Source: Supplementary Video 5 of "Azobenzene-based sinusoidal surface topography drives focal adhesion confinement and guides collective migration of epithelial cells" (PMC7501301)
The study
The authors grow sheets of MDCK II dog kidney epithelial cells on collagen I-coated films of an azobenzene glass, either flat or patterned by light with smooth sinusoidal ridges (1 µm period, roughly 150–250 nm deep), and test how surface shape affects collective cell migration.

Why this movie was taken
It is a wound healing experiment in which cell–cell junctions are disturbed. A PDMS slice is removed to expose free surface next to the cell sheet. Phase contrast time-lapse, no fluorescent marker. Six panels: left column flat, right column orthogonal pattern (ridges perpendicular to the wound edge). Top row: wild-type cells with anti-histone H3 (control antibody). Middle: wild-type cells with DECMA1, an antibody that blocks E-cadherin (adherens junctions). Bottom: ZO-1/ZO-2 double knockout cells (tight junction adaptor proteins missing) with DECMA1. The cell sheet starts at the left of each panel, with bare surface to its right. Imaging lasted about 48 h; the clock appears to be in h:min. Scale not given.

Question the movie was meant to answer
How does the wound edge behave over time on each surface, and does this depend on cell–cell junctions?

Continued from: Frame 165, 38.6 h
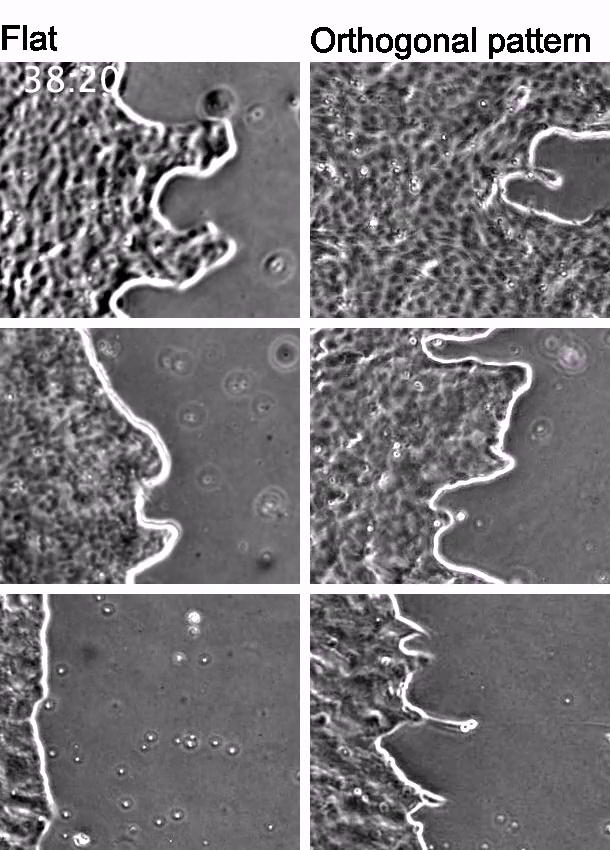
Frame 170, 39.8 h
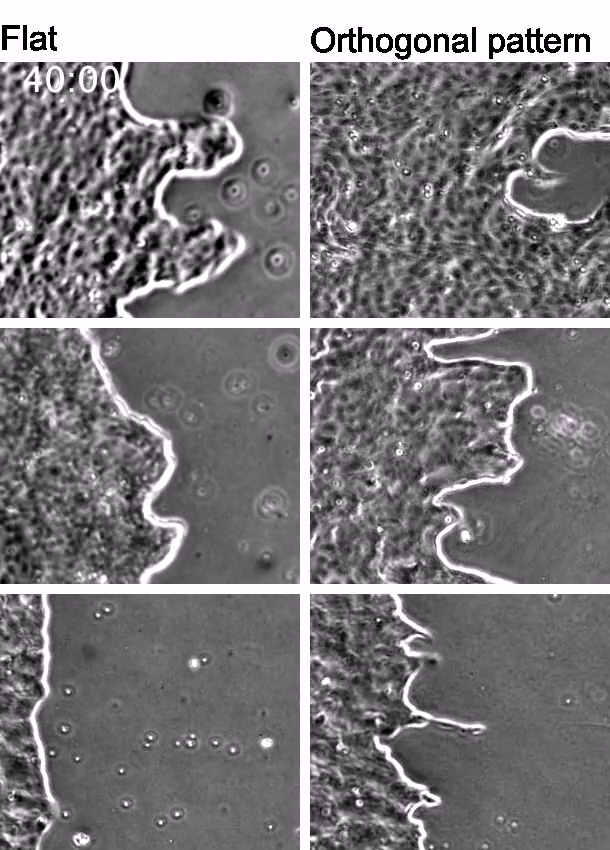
Knockout cells on ridges rebuild the long tip from the two round bodies, which are most likely daughters of the divided tip cell. Both flatten from about 38:40, and the outer one sends a thin process forward along the ridges, recovering about a third of the lost ground by 39:00 and then holding it. In other cells, daughters respread along retraction fibres left by the mother and reoccupy her footprint (PMC7614879), which would explain why the tip regrows along the same line. The lower tip blunts and shortens slightly while the bays hold, so each tip still behaves on its own. The flat knockout edge stays still.

Flat control cells advance as a joined front: both tips, the bay and the outer flanks move forward, and the squared upper tip rounds off. On ridges, the notch projection loses its bright, round end and thins, probably by spreading, while the apex recovers the ground it lost; its slip back was temporary.

DECMA1-treated cells on ridges advance between the stalled upper tip and the lower corner. On flat film, cells smooth the stepped cleft into one shallow curve as both lobes creep forward, so both sheets still even out locally.

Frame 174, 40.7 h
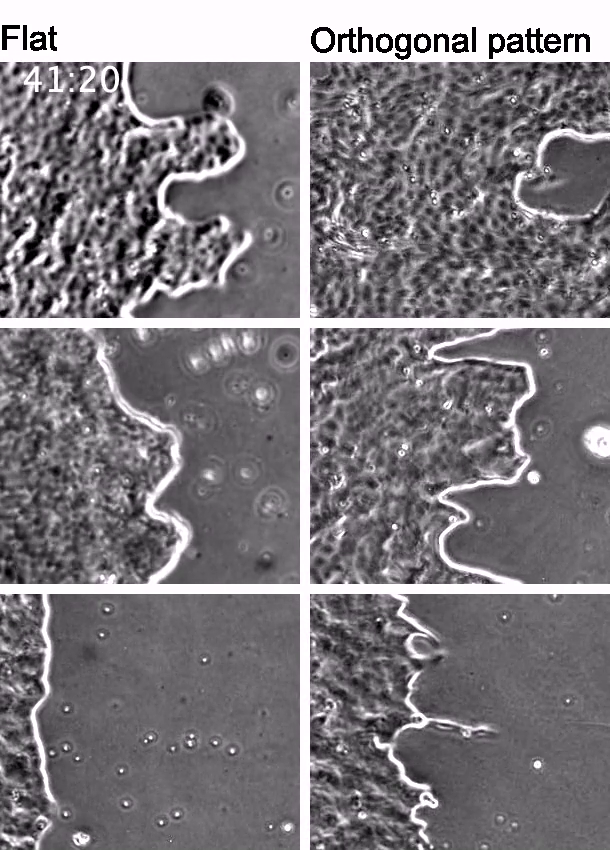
Knockout cells on ridges now show that neighbouring outgrowths can meet. The two points above the long tip curve around the small cleft between them until, after about 40:40, their margins form a nearly closed ring. The cells probably touch and trap a small patch of bare surface, though a lasting junction cannot be judged. The paired points are therefore not as independent as I suggested. The two daughter cells in the long tip stretch out, so it thins and lengthens along the ridges, and cells beside its base edge into the bay below. The lower tip, in contrast, pulls back within about 20 minutes by 40:40 and its end rounds up, perhaps for another division. The flat knockout margin stays still.

Control cells on ridges are narrowing the notch from several sides: its apex creeps forward, the projection flattens and the lower lobe's cells spread up toward the opposite side, partly enclosing the gap at the edge of view. On flat film, control cells fill the lower finger's flank into a second corner, squaring its point while the upper tip barely moves.

DECMA1-treated sheets creep forward on both surfaces without changing form much.

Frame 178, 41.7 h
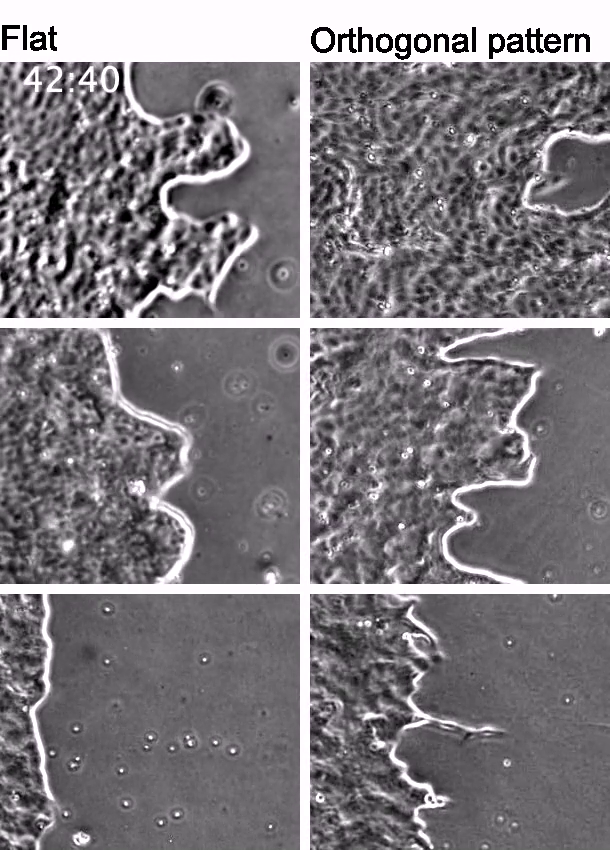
Knockout cells on ridges are closing the small gap they encircled. The ring formed by the two curved points shrinks to a narrow crescent by 42:40, mostly after 41:40, as cells appear to spread inward over the trapped surface. This strengthens the reading that the points touched, though crawling alone could fill so small a patch, so it does not prove a strong junction. In the long tip, the outer daughter cell regains the dividing cell's former reach by about 42:20, while a small side process grows behind it, probably from its sister. The lower tip appears as two small rounded bodies at 41:40 and then extends a short process again, which suits a division but does not prove one. The shared bay holds, and the flat knockout edge stays still.

Control cells on ridges narrow the notch from its apex and sides as its projection thins. On flat film, the upper tip advances a little, and the lower finger's front pulls out a pointed lower corner.

DECMA1-treated cells on ridges advance at both outgrowth corners and in the bays flanking them, so front and followers move together here despite the antibody. On flat film, the upper lobe gains more than the cleft, which deepens slightly.

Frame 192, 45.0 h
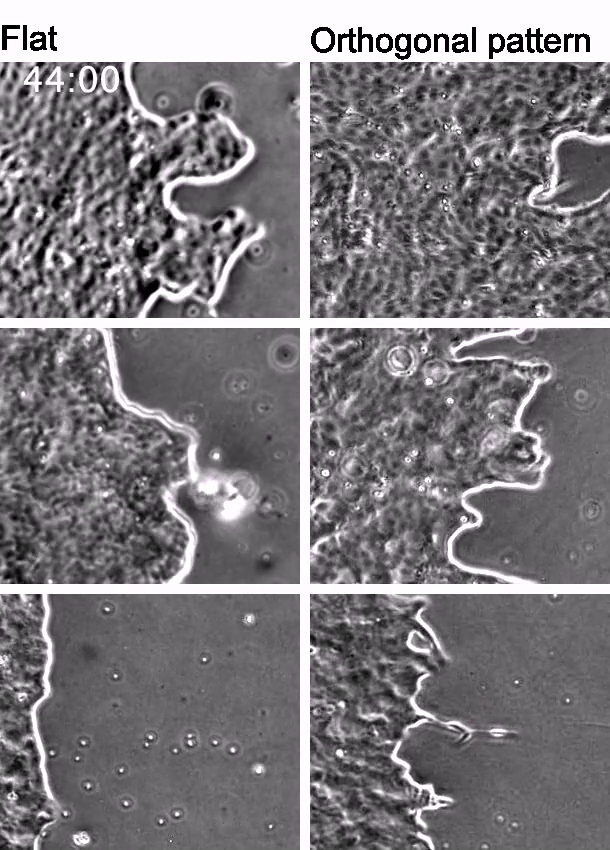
Knockout cells on ridges appear to be shedding a second cell, and it is one of two cells born at the tip about six hours ago. The outer daughter at the end of the long tip draws into a bright spindle along the ridges, its link to the cell behind, probably its sister, thins to little more than a thread by 43:20, and the authors circle it at 43:40. It creeps forward while the cell behind stays put, so its traction probably exceeds what the impaired junctions can hold, as in the first loss; a contact rebuilt only recently after division might be weaker still, but that is a guess. A fine tether may remain, so complete separation is not certain. The encircled gap nearby reopens from a crescent into a small clear loop, so the closure I described has not continued. The flat knockout edge stays still.

Wild-type sheets remain connected. With DECMA1, both outgrowth corners and the bays on ridges advance together; on flat film the cleft also moves forward, partly masked by an out-of-focus floating clump. Control cells on ridges narrow the notch and bring its projection close to the lower wall, while flat controls extend both tips and the bay edge creeps after them.

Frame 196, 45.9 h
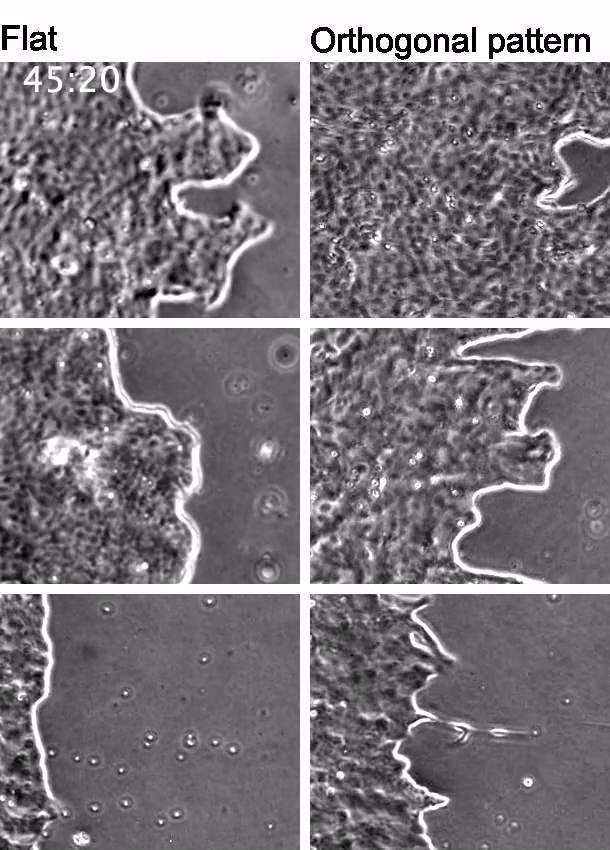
The probable second escape in the knockout sheet on ridges continues. The spindle-shaped cell moves steadily forward along the ridge direction while the cell behind it stays almost fixed, so the thin process between them is drawn out longer. A fine tether may still hold, so full separation remains unproven. Other knockout cells behave locally: the youngest spike lengthens slightly beside its small gap, while the lower tip loses its side processes, smooths and shortens a little. The flat knockout edge stays still.

Wild-type sheets advance without shedding cells. With DECMA1 on ridges, both corners gain more than the bay between them, which deepens slightly, although the flanking bays also move forward. On flat film, the drifting clump uncovers a cleft that has advanced more than the lobes and become shallower, probably by local filling.

Flat control cells move their bay forward along with both tips, consistent with shared pull. On ridges, control cells keep shrinking the notch from its apex and upper side.

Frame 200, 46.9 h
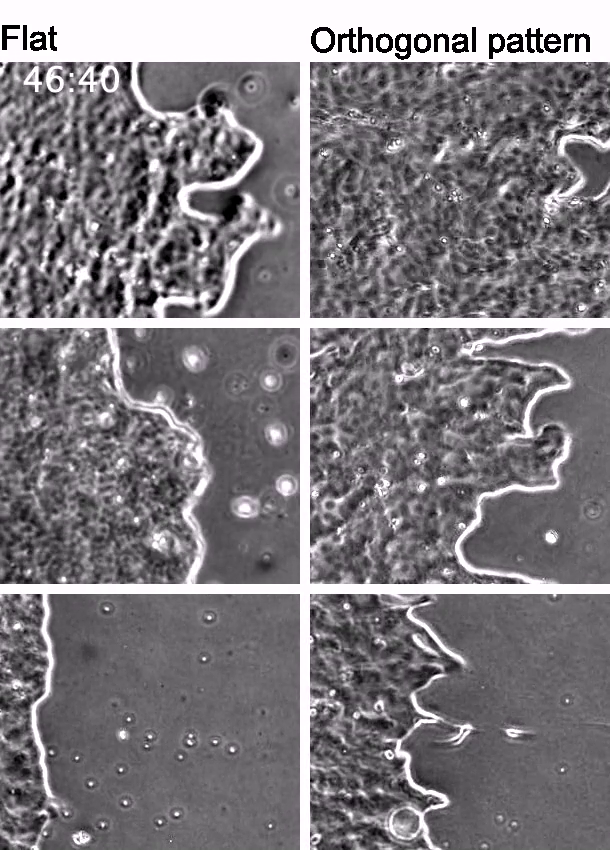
On ridges, the second knockout cell now appears to break free. The thin process behind the spindle-shaped cell is still drawn out at 45:40, but by about 46:20 no link is visible, and the cell shortens into a compact, bright body that has moved a little forward while the cell behind stays put. Pulling in of a stretched rear once its attachment fails would explain this, though a tether too fine for phase contrast cannot be excluded. Nearby, the youngest spike lengthens and its adjoining gap narrows to a slit again, so that gap is still opening and closing. The flat knockout edge stays still.

Wild-type sheets lose no cells. With DECMA1 on ridges, both corners again outpace the bays; on flat film, the upper lobe and cleft advance together as rounded bodies drift past, probably loose cells. Flat control cells extend the lower tip and their bay about equally, consistent with pull shared through intact junctions. Controls on ridges keep closing the notch from its apex.

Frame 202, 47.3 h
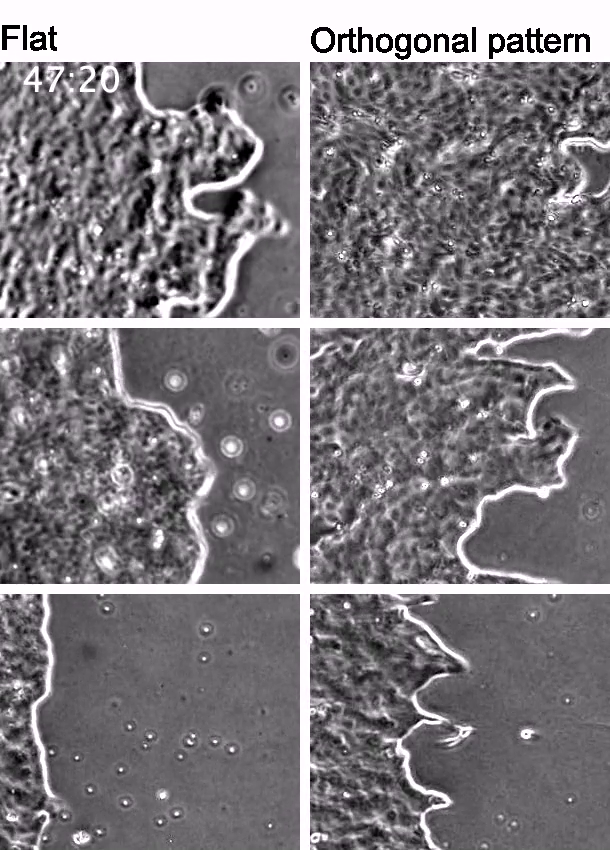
On ridges, the second knockout cell is now almost certainly free. It shortens from a spindle into a small, bright, rounded body while moving a little further forward, and no link to the cell behind is visible, even though that cell stays put. Release of tension along its axis, followed by loss of spread adhesions, probably rounds it up: the first freed cell also rounded within about 40 minutes of breaking loose and later spread again. Rounding for division is unlikely, since this cell was itself born in the tip only about nine hours ago, but passive drift remains possible. Nearby, cells shrink the encircled gap from a slit to a small bright remnant, while the young spike and shared bay hold. The flat knockout edge stays still.

Wild-type sheets advance slightly without shedding cells. DECMA1-treated cells on ridges gain most at the lower corner, with the bay creeping after them, and on flat film they barely move. Flat controls move the lower tip and bay forward about equally, again consistent with shared pull, while controls on ridges appear to spread further into the notch, where the margin's halo breaks up.

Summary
MDCK cells at a free margin spread and pull on collagen, while junctions share that force with neighbours and followers. All six sheets began as thick margins at the start line, some already uneven. By 18:40, wild-type control cells on ridges had advanced about half the field, roughly three times as far as on flat film. They closed one deep notch by 15:00, while a second lagged and was almost closed within view by 47:20. Flat controls started slowly, then from about 24 h advanced as wide fingers with the bay following. With DECMA1, wild-type sheets stayed continuous, alternating between finger growth and local filling of bays; fingers reached further on ridges, but the mean front gained only slightly. Knockout cells with DECMA1 barely advanced on flat film. On ridges they formed slender tips beside slowly moving, concave bays. One cell broke away at about 10 h and travelled mainly along the ridges. At about 38:00 the cell at the longest tip almost certainly divided, and by about 46:20 its outer daughter had separated. Probably, weak junctions let local traction and contraction pull tips apart instead of moving the front together.

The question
Partly answered. On both surfaces the edge becomes uneven, and in every cell condition its leading points reach further on ridges (18:40, 33:00). The size of the effect depends on junctions: ridges roughly triple mean advance in controls at 18:40, add only about 15% with DECMA1, and turn a nearly still knockout edge into one that sends out tips. Fingers on flat film show that ridges are not required. Junction state also changes the form: broad connected lobes in controls, narrower but attached fingers with DECMA1, and thin tips with cell loss in the knockout on ridges (18:40, 47:20). The movie shows one field per condition, lacks knockout cells without DECMA1, and does not verify E-cadherin blockade, so the separate contributions of adherens junctions and ZO proteins remain unresolved.

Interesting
First, knockout sheets nearly stall on flat film yet extend on ridges. In other work, MDCK II sheets lacking ZO-1 and ZO-2 were more contractile, made almost twice as many leader cells and migrated less coherently, although single cells were not less motile (PMC8498871). Ridges may orient traction enough to overcome edge contraction; this is a guess. In this study's Supplementary Video 3, ROCK-inhibited clusters fail to align with ridges, so contractility may also be needed to sense them. Test with traction force microscopy and graded ROCK or myosin inhibition on both surfaces.

Second, the second cell to leave was born at the tip about eight hours earlier. Division may weaken the hold between tip and sheet, with low confidence: this is one case, and the first cell left without a visible division just before. Test with live histone and junction markers, counting divisions before detachment, and with a mitotic block.

Third, DECMA1 removed most of the ridge advantage while flat DECMA1 sheets kept pace with flat controls until about 26 h. E-cadherin may therefore matter most for turning ridge-guided pull into sheet advance; confidence is low with one field each. Test with E-cadherin knockout, antibody titration, junction tension sensors and velocity correlation, including untreated ZO knockouts.

